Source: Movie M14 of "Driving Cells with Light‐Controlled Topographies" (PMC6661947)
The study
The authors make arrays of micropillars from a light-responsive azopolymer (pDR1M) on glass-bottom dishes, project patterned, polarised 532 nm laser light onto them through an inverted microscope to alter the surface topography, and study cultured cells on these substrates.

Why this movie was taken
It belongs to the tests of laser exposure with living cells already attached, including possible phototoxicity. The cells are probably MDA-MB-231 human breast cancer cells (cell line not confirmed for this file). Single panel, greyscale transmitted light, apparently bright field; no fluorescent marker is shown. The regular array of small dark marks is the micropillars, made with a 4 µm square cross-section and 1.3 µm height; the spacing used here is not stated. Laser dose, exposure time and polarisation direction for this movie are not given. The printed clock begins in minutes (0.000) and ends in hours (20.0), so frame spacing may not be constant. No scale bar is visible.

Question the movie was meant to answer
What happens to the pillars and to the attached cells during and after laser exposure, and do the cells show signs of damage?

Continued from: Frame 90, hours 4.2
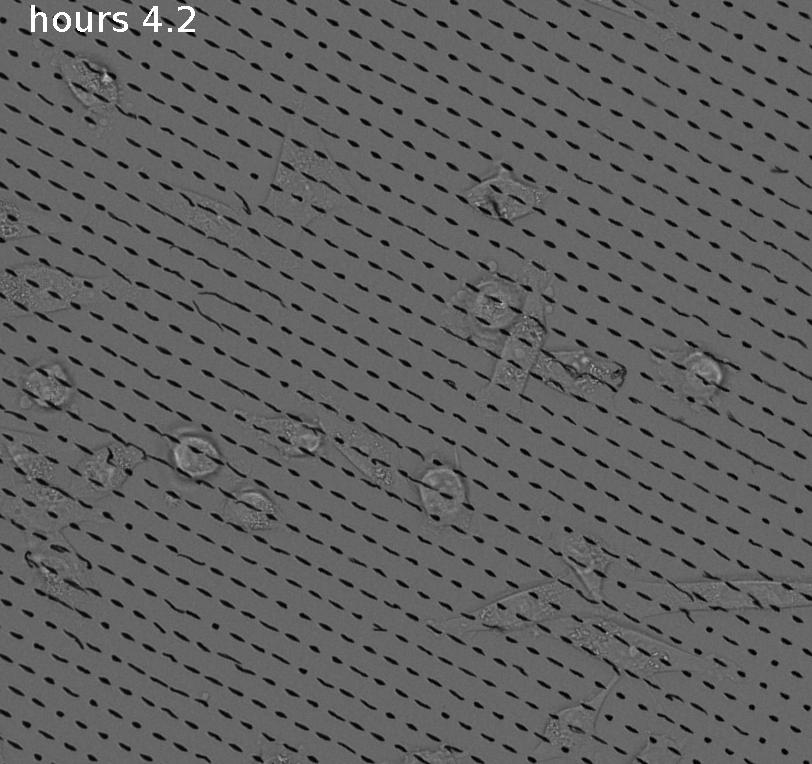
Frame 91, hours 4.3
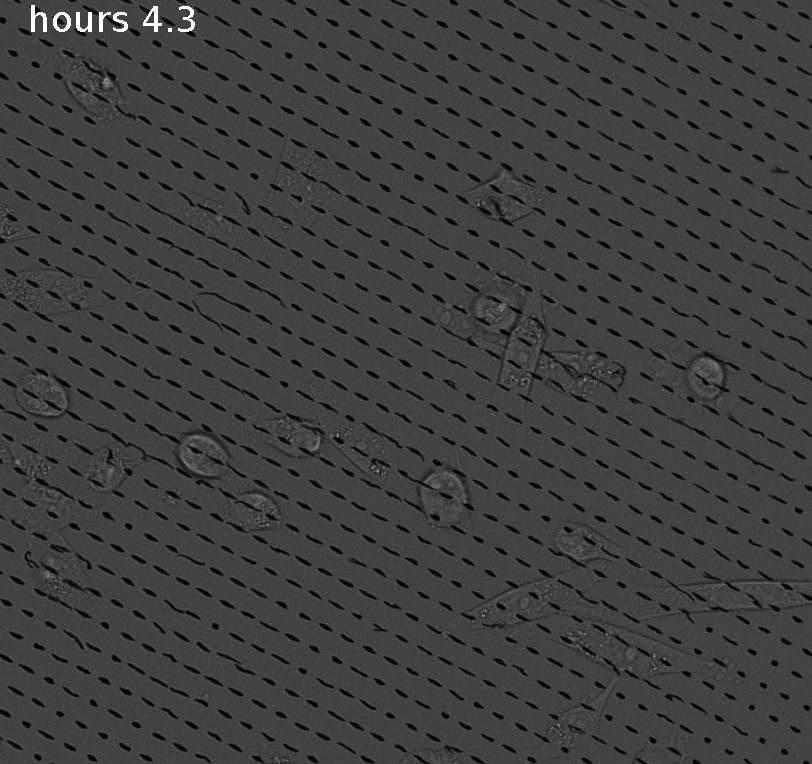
Some weakly attached cells are changing from irregular, blebbing spheres to smoother ovals, probably as cortical actin re-anchors to the membrane and blebs are pulled back in. The cell that came in from the left margin has lost its side bulges and now has a broader, continuous outline. The middle cell of the left-hand row also becomes oval. Both lie roughly along the streaks, but two barely spread cells are too few to show guidance, and neither has sent out a clear lamella.

In the lower-right group, the triangular cell lets go of its downward process and gathers into a teardrop with a short taper. Local adhesion failure under myosin tension fits this better than general injury, because its elongated neighbours stay spread. The persistently blebbing cell still has rounded bulges, including large ones on its outer side, while the cell beside it remains spread. Nuclei look clearer, probably because the focus changed. The streaks hold their shapes.

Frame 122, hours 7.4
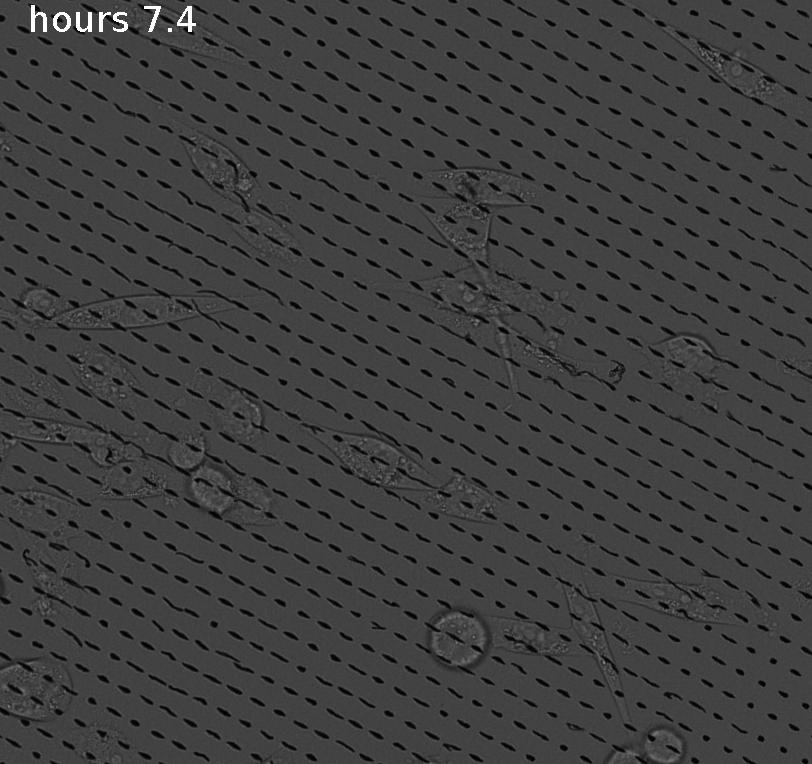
Recovery has moved from reattachment to active crawling and probably to division. The middle cell of the left-hand row stretches out briefly at 5.3 hours, rounds up by 5.6 and is a large, smooth sphere at 6.4. By 7.4 two smaller round cells touch in its place while its tracked neighbours remain, so it probably completed mitosis. At the lower edge, another sphere present at 6.8 hours bulges at 7.1 and is also a touching pair by 7.4. No spindle or chromosomes are resolved.

The persistently blebbing cell has spread into a flat body with thin processes, and the round cell to its right puts out a lamella from about 5.0 hours, so my suspicion of slow death in this pair now looks wrong. The spindle beside them crawls up across the blebbing cell, trailing a long tail. Farther left, one cell passes its rounded neighbour, which then elongates.

Several spindles now lie roughly along the unchanged streaks, but others cross them, so guidance remains tentative. In the lower-right group, a sphere seen from 4.8 hours is still round, which could be delayed mitosis or lasting adhesion loss.

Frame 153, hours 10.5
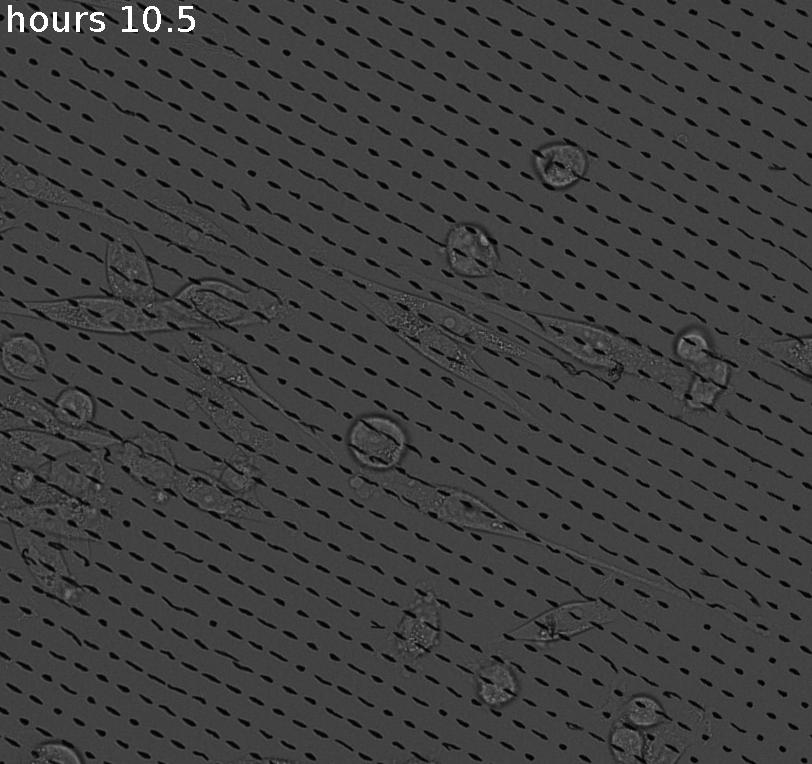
The population has regained working motility, and several crawling cells now follow the streaks. In the lower-right group, an elongated cell travels toward the centre along the streak axis from about 9 hours, leaving a long tail almost parallel to it; two neighbouring central cells also stretch that way. Elongated relief probably biases adhesion maturation and actin tension along its length. This is the best guidance evidence so far, though other spindles still cross the streaks.

The lower-right sphere becomes two touching round cells by 7.9 hours, so the rounding I left open was probably delayed mitosis, not lasting adhesion loss. One daughter later becomes irregular and granular, so full recovery is unproven.

The right-hand flattened cell also probably divides: it is a smooth sphere from 9.2 hours and splits into two bodies between 9.8 and 9.9. The lower body stays two-lobed, which could be cortical blebbing or an abnormal division. The central spindle rounds by 8.9 hours and remains a smooth sphere, and two upper cells round after 10 hours; mitotic entry or renewed detachment could explain both. The streaks persist.

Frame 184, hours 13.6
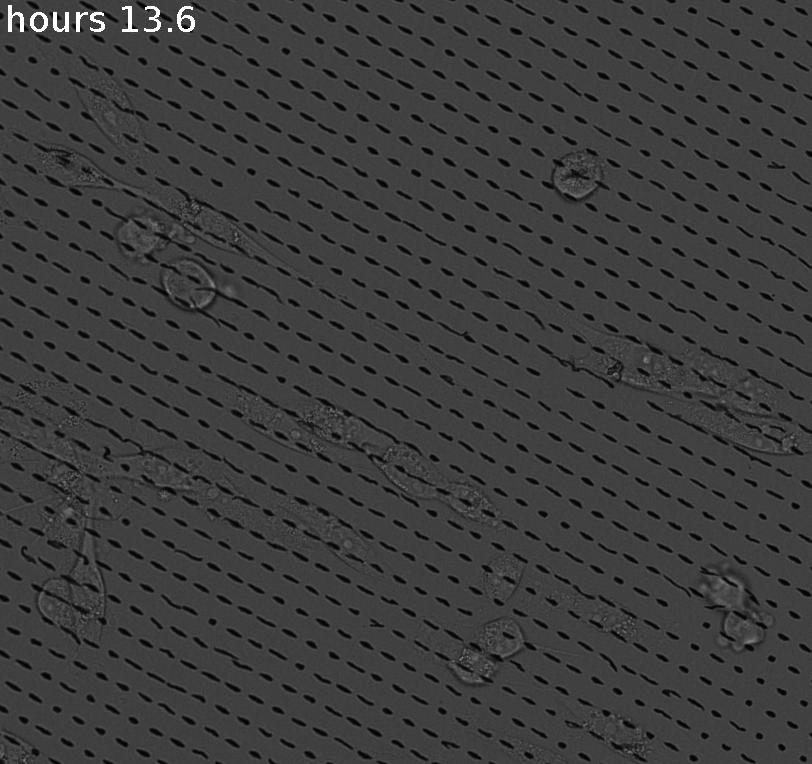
Cell division and crawling now dominate, and contact guidance is becoming more convincing. The smooth central sphere becomes two touching round cells by 11.5 hours, so its rounding was probably mitosis. By 12.6 hours that pair has spread, and its area now holds a chain of flat cells along the streaks. The right-hand group and the lower-left cells line up similarly. Adhesions and actin bundles probably mature best along the ridges, although a left-hand cell still extends across them. The tailed central cell withdraws its long process between 11.5 and 12.1 hours, probably by rear release.

The right-hand cluster resolves into two flat cells by 11.0 hours, its two lower lobes having merged into one cell, so a normal division with a blebbing daughter now fits better than an abnormal one. One upper round cell reattaches without visibly dividing; the other stays round for over three hours, suggesting mitotic delay or poor adhesion. At lower right, a sphere at 13.1 hours is now two blebbing bodies. Cytokinesis with vigorous cortical contraction is likely, but apoptosis remains possible.

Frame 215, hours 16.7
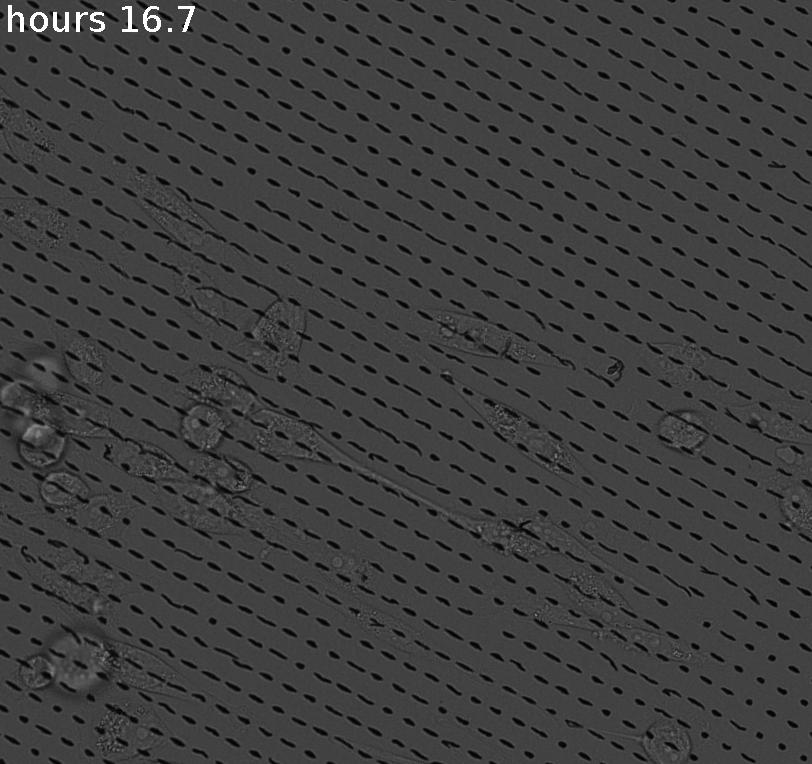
The population keeps dividing and migrating, but attachment after division is not always secure. In the right-hand group, one cell becomes a large smooth sphere by 14.2 hours and two touching cells by 14.8, fitting mitosis. That pair blurs upward off the substrate at 15.2-15.5 hours, leaving behind flat neighbours that were already beside it. A round pair, probably the same one, settles a few pillar rows away by 15.7, and one of its cells flattens by 16.2. An upper-left sphere likewise becomes a pair by 15.7 hours, and a triangular, spread cell now lies nearby.

Contact guidance strengthens: one spindle crawls leftward along the streaks from the right-hand group, and two central cells are joined by a long process nearly parallel to them.

The persistently round upper cell breaks out in bulges at 15.2 hours, lifts by 15.7 and is then gone; death or detachment from failed mitosis or poor adhesion could explain this. The lower-right blebbing bodies give way to flat cells by 14.6 hours, favouring cytokinesis over apoptosis. The left-hand clump of round cells arrives at 15.3 beside a large opaque mass crossing the field, so these cells probably settled from the medium.

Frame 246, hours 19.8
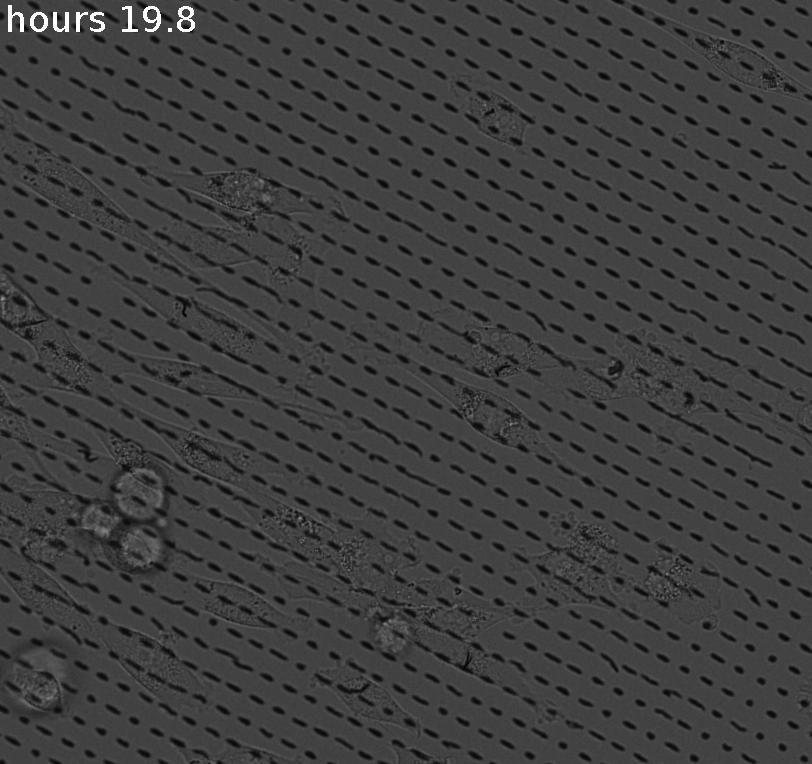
The population is still motile about 20 hours after the post-exposure clock restarted, and more of its crawling follows the streaks. Two cells enter the bare upper region from the right. One travels leftward roughly along the streak axis from about 17.7 hours, while the other moves more slowly and is now a long spindle. Central and lower-left cells lie similarly, probably because adhesions and actin bundles persist best along the ridges, although some left-edge cells cross more steeply. The long process between the two central cells is gone by 17.2 hours, presumably by retraction or separation.

In the upper left, two touching round bodies appear within six minutes at 17.9 hours on a spot that was nearly bare, one of them above the focal plane, so they probably settled there rather than dividing in place. They overlap into one bright, rounded body by 18.8, which flattens onto the streaks by 19.7. The right-hand round cell flattens at 17.7, rounds again by 17.8 and has spread by 18.2, another passing lapse of grip.

The left cluster still contains round cells, blurred above the substrate at 17.7 and later shifted inward, which favours loose attachment over division for most. The streaks remain stable.

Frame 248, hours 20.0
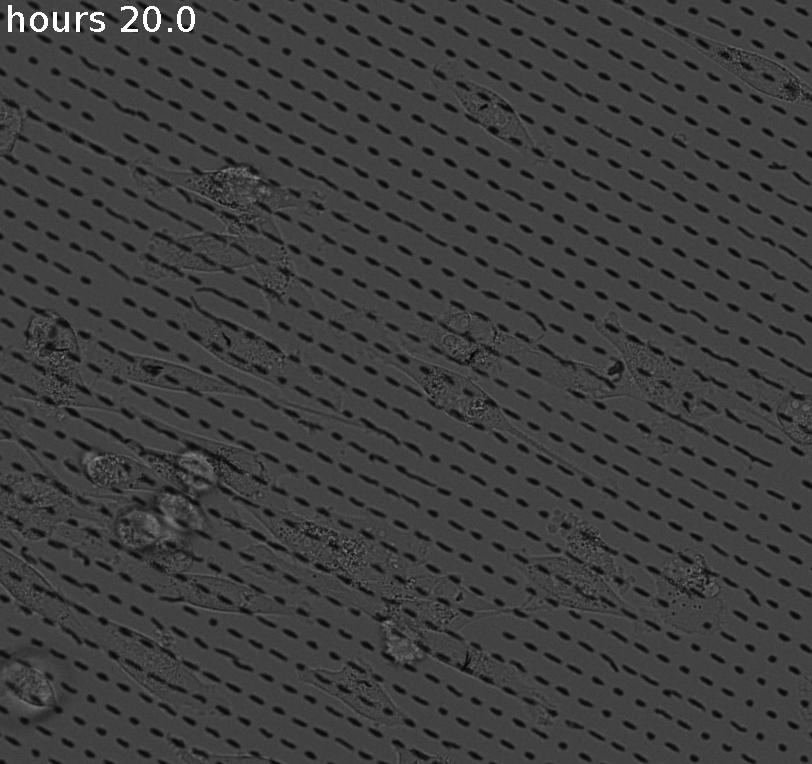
Adhesion and release are still cycling rapidly as the recording ends. The clearest case is the long upper-left spindle, stretched along the streaks at 19.8 hours. By 19.9 its trailing end has let go and its body has recoiled to the left margin behind a lumpy tail; by 20.0 only a compact, rounded part remains in view. Rear release under stored myosin tension fits, and a faint line along its former path is probably a retraction fibre. A two-bodied cell group near that margin also shortens, while the cell in the bare upper region narrows into a spindle steeper than the streaks.

The left cluster shows three round cells at 19.8 and 19.9 hours and four, more spread out, at 20.0. Its visible number was already at least four at 19.7, so cells are probably sliding over one another at different heights; this gives little reason to infer a division, and loose attachment remains the better reading.

Most cells remain attached and the streaks persist: early injury did not cause general death, but individual losses and lasting damage remain possible.

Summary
Crawling cells balance actin-driven spreading, integrin grip and myosin contraction, while the azopolymer flows when light cycles its azobenzene groups. At first most cells were spread across compact pillars. From about 0.17 to 2.9 clock minutes the cell bodies glowed and faded, probably marking illumination, and the pillars stretched along one diagonal axis, fastest during the first half minute of glow and progressively more slowly after that. Several cells then lost grip: one of a joined pair rounded from about 1.3 minutes, one spindle recoiled into a sphere between 2.2 and 2.5 minutes, and others retracted after the glow stopped, some during the unrecorded gap before the clock restarted in hours.

Many rounded cells respread between 0.6 and 3.5 hours, though some blebbed or rounded again, one of them repeatedly. From about 7 hours, large spheres gave way to touching pairs, probably by mitosis, and some of these sites later held flat cells. Crawling along the streaks became commoner from about 9 hours, probably because adhesions mature best along the elongated relief. At 20.0 hours most cells were attached, and the streaks had persisted.

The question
The movie answers this partly. The pillar result is clear: compact marks at 0.000 minutes are streaks by 2.988, beneath cells as well as on bare substrate, and remain so at 20.0 hours, although a few stay compact. Cells show acute stress through retraction and rounding (1.3 to 3.8 minutes and 0.0 hours), but respreading (0.6 to 3.5 hours), probable division (7 to 16 hours) and crawling to 20.0 hours argue against general lethal damage. Stem cells on the same polymer also stayed anchored after 488 nm writing, without major cytotoxicity (PMC9355574). Phototoxicity is not isolated here: there is no unexposed control, viability dye or stated dose, light timing is inferred, and cells enter, leave and settle from the medium. One long-rounded cell blebbed and was lost near 15.7 hours, and a probable daughter pair lifted off its site. Sublethal or DNA damage remains possible.

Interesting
The cells' prevailing axis switched. Most early spindles lay across the future streak axis, whereas many at 20.0 hours lie along it. This suggests that new topography overrides earlier polarity after a delay. I am moderately confident, since crowding and migration could contribute. Measure single-cell angles with streaks written along different directions, and image paxillin and actin.

Retraction was delayed and varied between cells, as did their glow. A light-absorbing content, perhaps polymer dye taken up by cells, could sensitise them to oxidants. The differences are clear, but the link is a guess. Take emission spectra, correlate initial glow with rounding, and compare cells on glass, with antioxidants, or with calcium and ROS reporters.

Some streaks are long and hooked, several beside cells, and persist after those cells leave. Traction or lensing by cells might shape softened polymer, leaving an imprint. My confidence is low, because irregular streaks also occur on bare substrate. Map streak shape against cell edges, use atomic force microscopy, and repeat with blebbistatin or transparent beads.

